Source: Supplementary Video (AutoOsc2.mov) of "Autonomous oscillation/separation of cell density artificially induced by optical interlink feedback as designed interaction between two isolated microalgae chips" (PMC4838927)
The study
The authors confine two motile, light-responsive microalgae in separate 25-square PDMS micro-aquariums and link them only through computers, which measure swimming in each chip and project blue light onto the other.

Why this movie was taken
It shows the experiment with fixed illumination patterns. Left, Euglena gracilis (dish A, about 400 cells); right, Chlamydomonas reinhardtii (dish B, about 1300 cells). Red-orange marks are swimming traces; bright blue marks squares lit with blue light (about 20 mW/cm2, from below). Two groups of 12 squares are defined; the centre square is never lit. The two central bars show, for each dish, the relative difference in trace area between groups I and II, with lines at the preset threshold (probably 0.4). Passing the threshold in one dish sets which group is lit in the other. Printed: time step and clock (min:s), about 1.47 s per step. Feedback is programmed to start at step 500, with group I lit. Squares are 480 µm wide.

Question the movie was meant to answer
How do swimming activity and cell distribution in each chip, and the illumination, behave before and after the feedback link is switched on?

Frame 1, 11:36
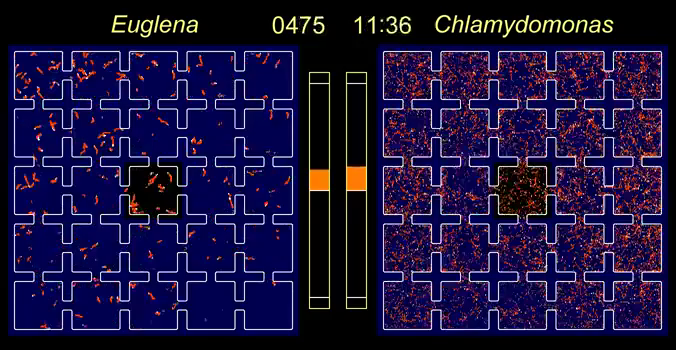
Two populations of single-celled swimmers share no water here, so computers must carry any influence between them. Euglena pulls itself along with one emergent flagellum. From other work, blue light activates a photoactivated adenylyl cyclase beside its flagellar base, raising cAMP and causing turning or tumbling, so cells tend to leave strongly lit areas. Chlamydomonas beats two flagella and senses blue-green light through channelrhodopsins at its eyespot; its response can be attractive or avoiding, depending on intensity and cell state. Trace area combines how many cells occupy a square with how actively they swim. The experiment asks whether each species' light response, by redistributing or slowing cells, can steer the light given to the other.

At step 475, 25 steps before feedback, neither population strongly favours one group: both bars lean the same way, only about a fifth of the way to threshold. Euglena is nevertheless patchy, with traces concentrated toward one corner and in the unlit centre, and sparse in many outer squares. Chlamydomonas swims throughout its chip, leaving many short traces, somewhat fewer along one edge. The 24 group squares carry only a uniform dim tint, possibly weak light or just the display; Euglena's central cluster would fit dark-seeking if it is light, but one frame cannot establish that.

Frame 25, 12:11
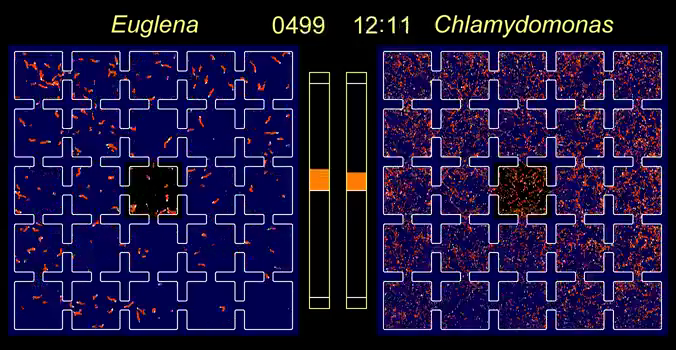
Both populations are still swimming without settling into either group, so this interval, which ends one step before feedback, shows the background noise the link will have to overcome. Euglena's imbalance dwindles to nothing about halfway through, then returns to roughly a fifth of threshold, with no change in illumination. Chlamydomonas slips only slightly and keeps the same lean. Euglena's larger swings probably reflect fewer moving cells: at typical speeds from other work, one crosses a square in several seconds, so a few crossings or pauses shift the group difference. Chlamydomonas averages this over many more swimmers.

Euglena remains concentrated toward the same corner, and Chlamydomonas stays sparser along the same edge, suggesting lasting local differences or slow mixing through the narrow gates. Euglena's trace area in the unlit centre is lower at the end, which weakens my dark-seeking suggestion, although fewer traces could mean departure or slower swimming.

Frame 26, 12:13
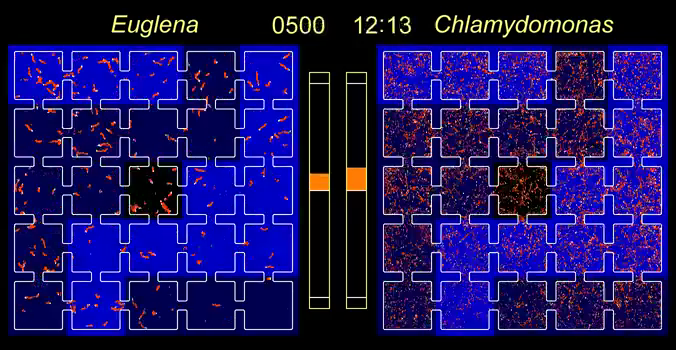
The link has just closed, and both species now face the same stimulus: the same 12 squares (group I) are brightly lit in each chip. This is the programmed starting state, not a choice by either population, since neither bar is near threshold. Euglena's imbalance shrinks slightly and Chlamydomonas's grows slightly, but both changes sit within the earlier fluctuations, so no response is visible yet.

That is expected after about one step. From other work, light sensing and flagellar steering can change within a second, but redistribution requires cells to turn, find a gate and cross squares, probably over many seconds to minutes. Euglena still leaves long traces in lit squares, including its crowded corner, and Chlamydomonas swims as densely as before. The lit squares thus inherit cells at their pre-light positions, giving a baseline: if blue light repels Euglena, traces there should thin in later steps. The dim tint persists in squares outside the lit group, so it is poor evidence for a strong earlier stimulus.

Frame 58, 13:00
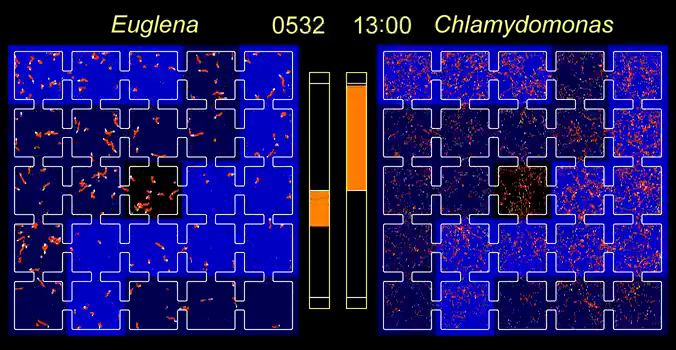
Both species have answered the first blue light, Euglena almost at once and Chlamydomonas in two phases. By 12:14, one step after light-on, Euglena in lit squares nearly all leave short, compact traces (long ones fall from about 30% to 6%), while cells in unlit squares change less. This synchronous turning in place is a photophobic response; from other work it starts within 2 s of blue light [PMC5325543]. Some longer tracks soon return. Its imbalance then reverses toward the unlit group, to about a third of threshold at most, which weakly supports avoidance.

Chlamydomonas quietens across its whole chip between 12:17 and 12:30, to about a fifth of its earlier trace area. Lit squares fade slightly faster, so the imbalance briefly tips about 20% toward the unlit group near 12:24. Unlit squares then keep fading while lit ones hold, and from about 12:40 swimming recovers almost only in the light. The imbalance passes threshold near 12:45, peaks near 12:52 and eases to just below it. In-place recovery suggests changed activity more than migration: lit cells may pause and then adapt, though scattered light or vertical swimming could contribute. Why unlit cells stay quiet is unclear.

Group I stays lit in both chips.

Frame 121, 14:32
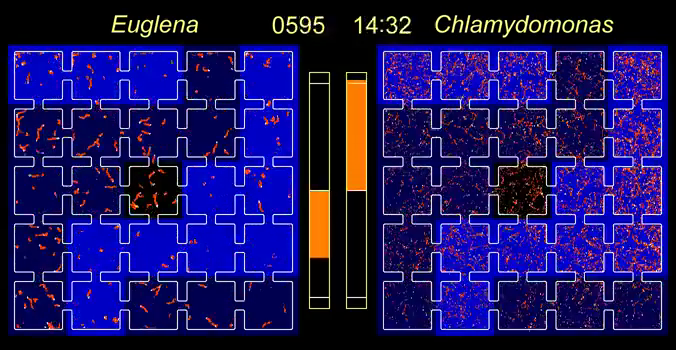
Euglena's avoidance is now building slowly, while Chlamydomonas settles into the light-favouring state it reached earlier. Euglena's imbalance toward the unlit group grows from about 30% of threshold to around half by 13:37, wavers there until about 14:01, peaks near four-fifths around 14:17, then eases to roughly three-fifths. Euglena in lit squares mostly leave short, compact traces, whereas many in unlit squares and the centre leave longer ones. Separate traces in lit squares drop from nearly 60 before light to about 40, and rise from about 50 to 70 in unlit ones, with the chip total almost unchanged. Net departure from the light is therefore likely, in addition to shorter displacement; stationary cells may escape the count. Cells probably keep turning in the light and swim straighter once they reach dimmer squares.

Chlamydomonas hovers around threshold. Its swimming in lit squares keeps rising until about 13:45, ending above the pre-light level, while unlit squares regain only a little. Because both sides rise together, the imbalance barely moves. The response is sustained, probably adapted activity or a balance of arrivals and departures. Group I stays lit in both chips: Chlamydomonas's crossings probably reselect the group already lighting Euglena, while Euglena has not crossed.

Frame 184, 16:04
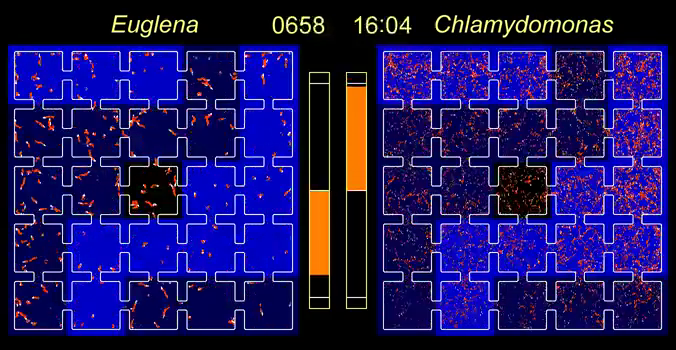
Both populations keep opposite preferences under unchanged light, but Euglena's is still growing. Its imbalance toward the unlit group wavers around two-thirds of threshold until about 15:10, with a brief dip to roughly 55% near 15:07, then climbs through three-quarters by 15:30 to about 80-90% by 16:04. Avoidance is thus sustained and slowly accumulating rather than a passing spike. Euglena in lit squares leave few, mostly dot-like traces, while those in the connected unlit squares and the centre leave longer ones. Cells probably keep turning in the light, which lowers trace area but also slows their escape, so the approach to threshold takes minutes. The unlit pocket cut off by lit squares remains sparser, especially at its corner; lit squares may act as barriers to cells seeking dark, although this corner was poor before.

Chlamydomonas still wavers a few percent either side of threshold, with dense traces in lit squares and quiet unlit ones, so its response shows little further adaptation. Group I stays lit in both chips, consistent with Euglena never reaching threshold and Chlamydomonas continuing to favour the group already lit.

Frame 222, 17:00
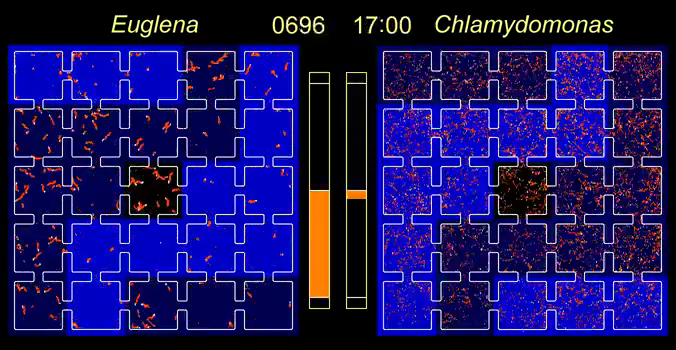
Euglena's avoidance has finally acted on the other species: the light on Chlamydomonas has jumped from group I to group II. Euglena's imbalance toward its unlit squares wavers between about 80 and 95% of threshold, then reaches the line at 16:44, and Chlamydomonas's pattern flips in the same step. Euglena thus needed about four and a half minutes of light to send its first signal. Its lit squares are now nearly empty of long traces, while the connected dark squares and centre stay active.

Chlamydomonas responds much faster. Its imbalance toward group I holds for about two steps, falls to about 60% of threshold by 16:51, then slightly past zero by 17:00. Swimming in the newly dark squares fades first, within a few seconds; the newly lit, previously quiet squares gain little before about 16:55, then fill quickly. Such local, rapid changes favour light raising swimming activity in place over mass migration, and show that the earlier preference followed the light.

Euglena stays lit in group I because Chlamydomonas has not crossed the opposite threshold. If it does, the loop should turn the light onto Euglena's refuge, acting as delayed negative feedback.

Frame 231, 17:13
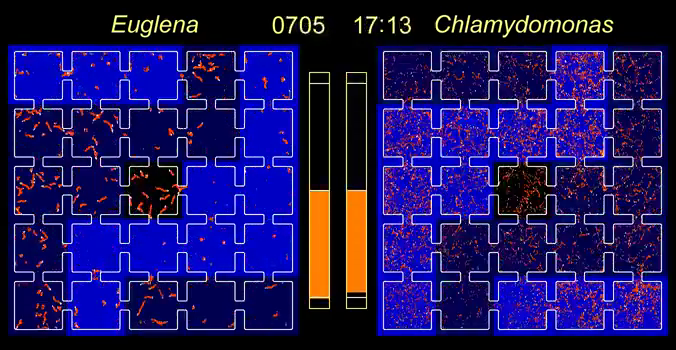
Chlamydomonas is completing its reversal: swimming activity now follows the light into group II, and the population is close to passing the signal back to Euglena. Its imbalance grows steadily from just past zero to about half of threshold by 17:04, four-fifths by 17:10 and about 95% at 17:13. Traces become denser in lit squares, while the formerly lit ones, only partly thinned at 17:00, now clearly quiet down. Activity therefore seems to rise with light and fade over tens of seconds in the dark, perhaps as the photoresponse decays. Swimming through gates could also contribute: from other work, cells moving at around 100 µm/s could cross a square in about 5 s.

Euglena hovers within about 5% of threshold, with small dips that leave Chlamydomonas's light unchanged. Its lit cells still leave compact traces, its dark-square cells longer ones. Because Chlamydomonas has not yet crossed, Euglena's refuge remains unlit.

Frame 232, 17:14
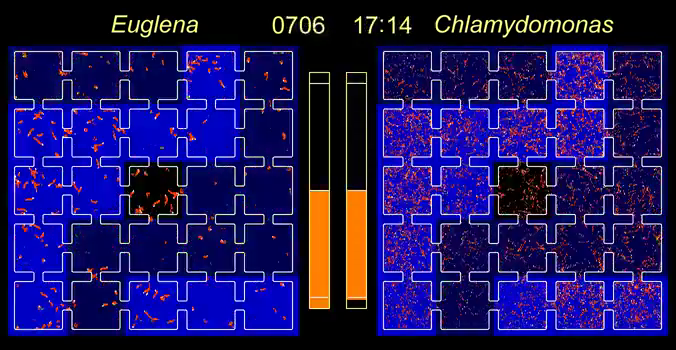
Chlamydomonas has now passed the signal back: its imbalance rises from about 95% of threshold to just past it, and within the same step the light on Euglena flips from group I to group II. Euglena's refuge is now its lit zone, as the negative-feedback reading predicted. Both species again share one pattern, because each has selected group II for the other.

Euglena is caught where its avoidance had left it. Its imbalance still favours group II, slightly beyond threshold, because the cells have had no time to leave. Traces in the newly lit squares are still mostly elongated. They are somewhat shorter than a step earlier, but so are those in the unlit centre, so this looks like step-to-step variation. As when the light first came on, the flip step itself shows no photophobic turning, perhaps because its traces were recorded before the new light. Cells in newly dark squares still leave sparse dots, so recovery of straight swimming is not yet visible.

Chlamydomonas keeps its light and its dense swimming there. If Euglena now avoids group II, its imbalance should fall over the coming minutes.

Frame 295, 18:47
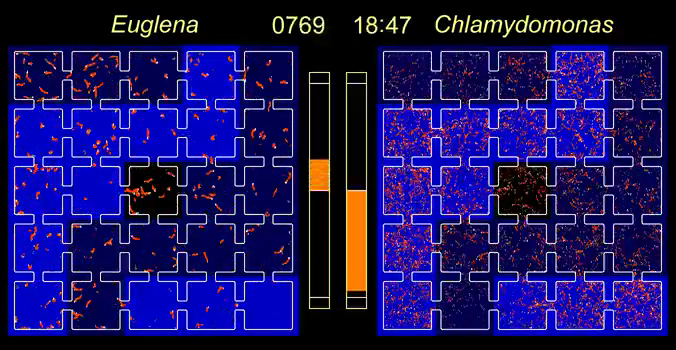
Euglena is reversing its preference away from the newly lit former refuge, as avoidance predicts. By 17:16, one step after the flip, nearly all lit cells leave compact traces, a synchronous photophobic turn, while longer tracks return in the newly dark squares within two steps. Its imbalance toward group II stays near threshold until 17:19, falls quickly to about two-thirds by 17:26 and one-third by 17:45, lingers just short of zero from about 18:05, crosses near 18:30, and reaches about 30% of threshold toward dark group I by 18:47.

The early drop therefore probably reflects changed swimming on both sides of the light edge. The slower phase probably adds migration: separate traces in lit squares fall from about 76 to 55, and those in dark squares rise from about 36 to 65, with little change in total. Renewed swimming by cells already there could also contribute.

Chlamydomonas fills its bar from about 17:20 to 18:20, hiding any peak, then sags to about 94%, perhaps through partial adaptation. This decline does not switch Euglena's light, and Chlamydomonas keeps group II because Euglena has not reached the opposite threshold.

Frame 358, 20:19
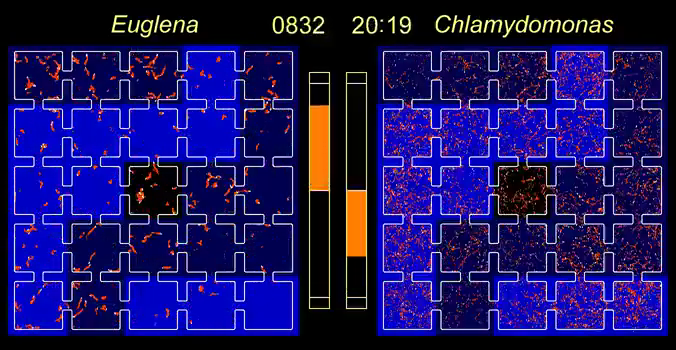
Euglena's avoidance keeps building while Chlamydomonas's preference for its lit squares weakens, although the light does not change in either chip. Euglena's imbalance toward dark group I climbs steadily, from about 30% of threshold to half by 19:18, two-thirds by 20:03 and nearly 80% by 20:19. Lit squares grow sparse and their remaining traces are mostly compact, while longer ones collect in the dark corner pocket that was crowded at the start. Lit squares bound that pocket, so cells turning back at the light edge could be retained there. Some dark squares elsewhere remain almost empty, so redistribution is uneven.

Chlamydomonas slides from about 94% of threshold to about 62%, levelling near 80% between 19:18 and 19:48. Swimming thins modestly in several lit squares and recovers in some dark ones, which fits adaptation to both conditions, though exchange through gates could contribute. The near-constant response I described under group I was therefore not general. The sag does not release Euglena's light, because switching requires the opposite threshold.

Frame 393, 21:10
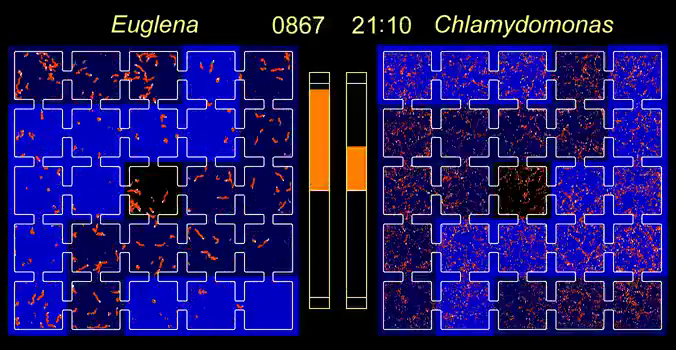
Euglena has sent its second signal: its avoidance of group II crosses threshold at 20:54, and in the same step the light on Chlamydomonas flips back to group I. Euglena's imbalance climbs from about 75-80% of threshold to 93% by 20:43, holds there, then steps just past the line and stays within a few percent of it, ending near 93% without undoing the switch. Its lit squares hold few, mostly compact traces, while longer tracks continue in the dark corner pocket and the unlit centre.

Chlamydomonas, steady near 60-69% toward group II beforehand, falls to about a third by 21:02, crosses zero near 21:07 and swings to about 40% toward group I by 21:10. Swimming first lingers in newly dark squares, then fades; it rises little in the newly lit squares for the first ten seconds, then steeply. Previously dark cells thus respond within seconds, so the earlier sag was probably adaptation, not general exhaustion.

Euglena needed about 3 min 40 s to reverse its preference, Chlamydomonas about half a minute last time, so Euglena's slow redistribution probably sets the loop's pace. Euglena's own light stays on group II until Chlamydomonas reaches the opposite threshold.

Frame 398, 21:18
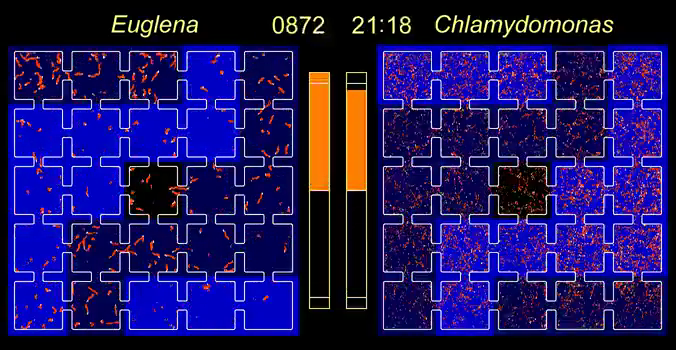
Chlamydomonas is completing its second reversal, and its activity is close to sending the light back onto Euglena's current refuge. Its imbalance toward group I climbs from about 40% of threshold to nearly three-quarters by 21:13, pauses for one step, then reaches about 94% by 21:18. Traces grow denser in several lit squares while the recently darkened ones quieten, so both sides contribute. With the light flipped 24 s ago, the response is about as quick as the first reversal, which took some 30 s but started from a stronger opposite lean. The earlier sag therefore did not blunt the cells' response to a new light change, which supports reversible, local adaptation.

Euglena, already within a few percent of threshold since 20:54, strengthens its avoidance of group II: by 21:12 it fills the bar, staying there and hiding any peak. This one-step jump comes with fewer and shorter traces in lit squares, so it probably reflects swimming more than migration. The excess reselects the light Chlamydomonas already has. Euglena's own light stays on group II because Chlamydomonas has not quite crossed.

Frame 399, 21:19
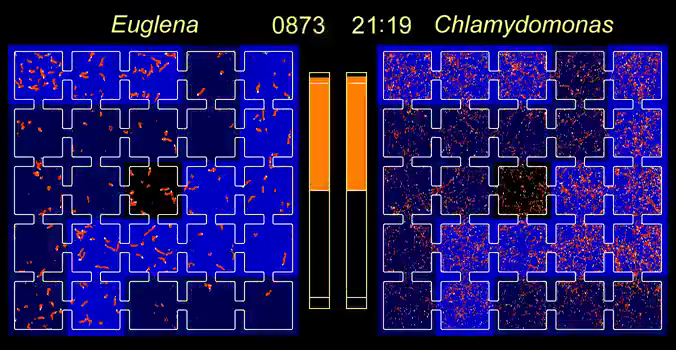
Chlamydomonas has closed the loop: its imbalance toward group I rises from about 94% of threshold to about 5% past it, and within the same step the light on Euglena flips from group II to group I. Both chips are again lit in group I, as when feedback began, so four switches have completed one full cycle in about nine minutes. This supports delayed negative feedback, with most of the delay in Euglena.

Euglena is again caught in the refuge it had chosen. Its imbalance drops from a full bar to about 4% beyond threshold, still favouring group I because cells cannot have moved away yet. Cells in the newly lit corner pocket and beside the centre still leave long tracks, almost as long as one step earlier, so no photophobic turning is visible yet. The earlier flip steps showed none either. Newly dark squares remain sparse, with no clear recovery. The small drop alone could still be noise.

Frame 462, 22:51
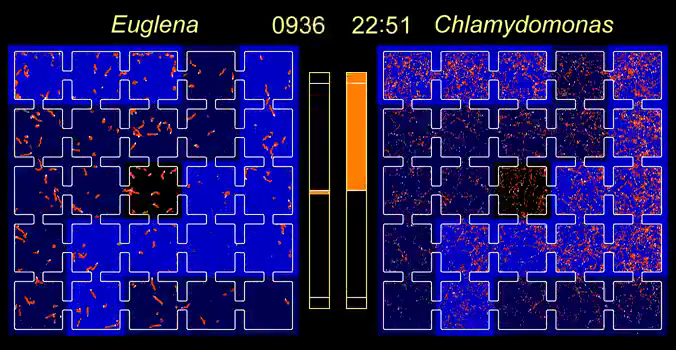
Euglena is abandoning group I, its former refuge, for the second time since feedback began. The retreat starts with a second clear volley: at 21:21, one step after the flip, nearly every cell in the lit squares leaves a compact dot, a synchronous photophobic turn, before longer tracks return over the next ten seconds or so. Its imbalance then falls to about 90% of threshold by 21:34, two-thirds by 21:50 and 40% by 22:06, wavers between about 10 and 20%, then just passes zero by 22:51. This takes around 90 s, somewhat longer than the previous reversal, without the same steep early drop. Separate traces fall from about 85 to 57 in lit squares and rise from about 37 to 57 in dark ones, including two that were nearly empty. That supports cells arriving through gates as well as quiet cells resuming swimming. Lit squares along one outer edge keep some traces, and the far corner of the cut-off dark pocket stays sparse, so escape is uneven.

Chlamydomonas fills its bar throughout, with about 30% more trace area in lit squares than in its first response to group I; previous light exposure may have primed it. That area eases by about a tenth, a small sag the full bar hides. Neither light switches, because Euglena remains far from the opposite threshold.

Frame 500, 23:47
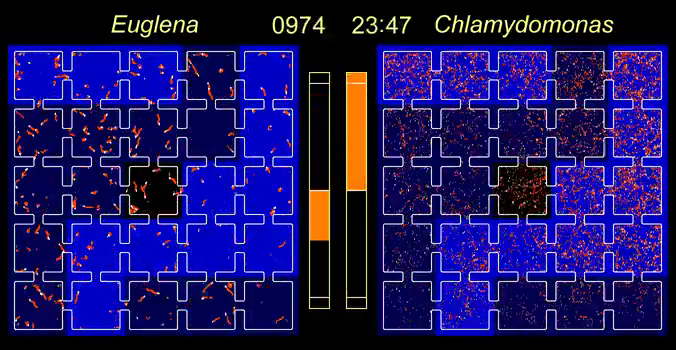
Euglena's avoidance of group I is now clear, building in steps rather than smoothly. Its imbalance toward the dark squares wavers between about 5 and 20% of threshold until 23:19, rises to about 45% by 23:38, then barely increases by 23:47. Along the lit outer edge that still held cells, long traces give way to fewer, mostly compact ones, while a lit square bordering the dark pocket nearly empties by about 23:15. Within that pocket, the middle square gains longer traces, so some cells have probably entered through gates or resumed straight swimming; its far corner remains sparse. Another dark square, beside the lit edge, has few traces at the end, so darkness alone does not guarantee occupancy.

Chlamydomonas keeps its bar full, with dense swimming in lit squares. Trace area there nevertheless ends about a sixth below its level just after this exposure began, while dark squares regain a little, so a slow adaptation is probably hidden by the bar's limit. The unlit centre and a dark square flanked by lit ones also stay fairly active, perhaps through scattered light or cells crossing from lit neighbours. Neither light switches, since Euglena is only halfway to threshold.

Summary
The computer link couples two opposite light responses into delayed negative feedback. Euglena in lit squares leaves shorter, fewer traces, while longer tracks collect in the dark; Chlamydomonas swims more where lit. Each population's preference sets the other's light.

Before feedback (11:36-12:11), neither species strongly favoured a group. From 12:13, group I was lit in both chips. Euglena turned in place within one step, as it did after each later flip onto its refuge (17:16, 21:21). Chlamydomonas briefly quietened, then swam mainly in lit squares and reached threshold near 12:45. Euglena's avoidance took until 16:44 to reach threshold, turning Chlamydomonas's light to group II. Chlamydomonas reversed in about 30 s and at 17:14 turned the light onto Euglena's refuge. Euglena then needed 3 min 40 s to reverse, switching Chlamydomonas back at 20:54; Chlamydomonas returned Euglena's light to group I at 21:19, completing one cycle. By 23:47 Euglena was again avoiding group I, about 45% of the way to its next switch, while Chlamydomonas's bar stayed full.

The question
The movie answers it partly. Before the link, both imbalances stayed well below threshold under unchanging illumination (11:36-12:11). Afterwards, activity followed light in Chlamydomonas and avoided it in Euglena (14:32), and patterns alternated through four switches (16:44, 17:14, 20:54, 21:19), with most of the delay in Euglena. Group I was imposed at the start; the later switches came from the cells.

One full cycle cannot show a stable period. The pre-feedback view lasts about 35 s, and there is no unlinked control. Trace area mixes cell number with swimming. Separate Euglena traces shift between groups while their total stays near 120, so redistribution is likely, though without tracked cells it is not proven; Chlamydomonas's changes look mainly like activity. Full bars hide peaks.

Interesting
First, Chlamydomonas quietened to about a fifth of its trace area just after first illumination, even in unlit squares, then recovered mainly in lit ones. Later flips brought no comparable collapse. This could be a photoshock-like pause triggered partly by scattered light. I am fairly sure of the dip, unsure of its cause; lighting one optically isolated square while tracking single cells would test it.

Second, Chlamydomonas's response differed between exposures: lit-square swimming held steady in the first group I exposure, while its preference sagged under group II (about 62% of threshold by 20:19). In the second group I exposure swimming was about 30% stronger than in the first and eased by about a sixth behind a full bar. Adaptation, priming by earlier light or lasting local differences could explain this. I am fairly sure of the differences, not of the cause; repeated pulses with the starting group swapped would separate these explanations.

Third, Euglena's refuges filled unevenly: some dark squares stayed sparse (17:14, 23:47), and the corner pocket enclosed by lit squares held many cells at 21:10, although it was crowded from the start. Lit squares may act as barriers because turning cells escape slowly. This is a tentative reading; tracking gate crossings under patterns with connected versus isolated dark squares would test it.

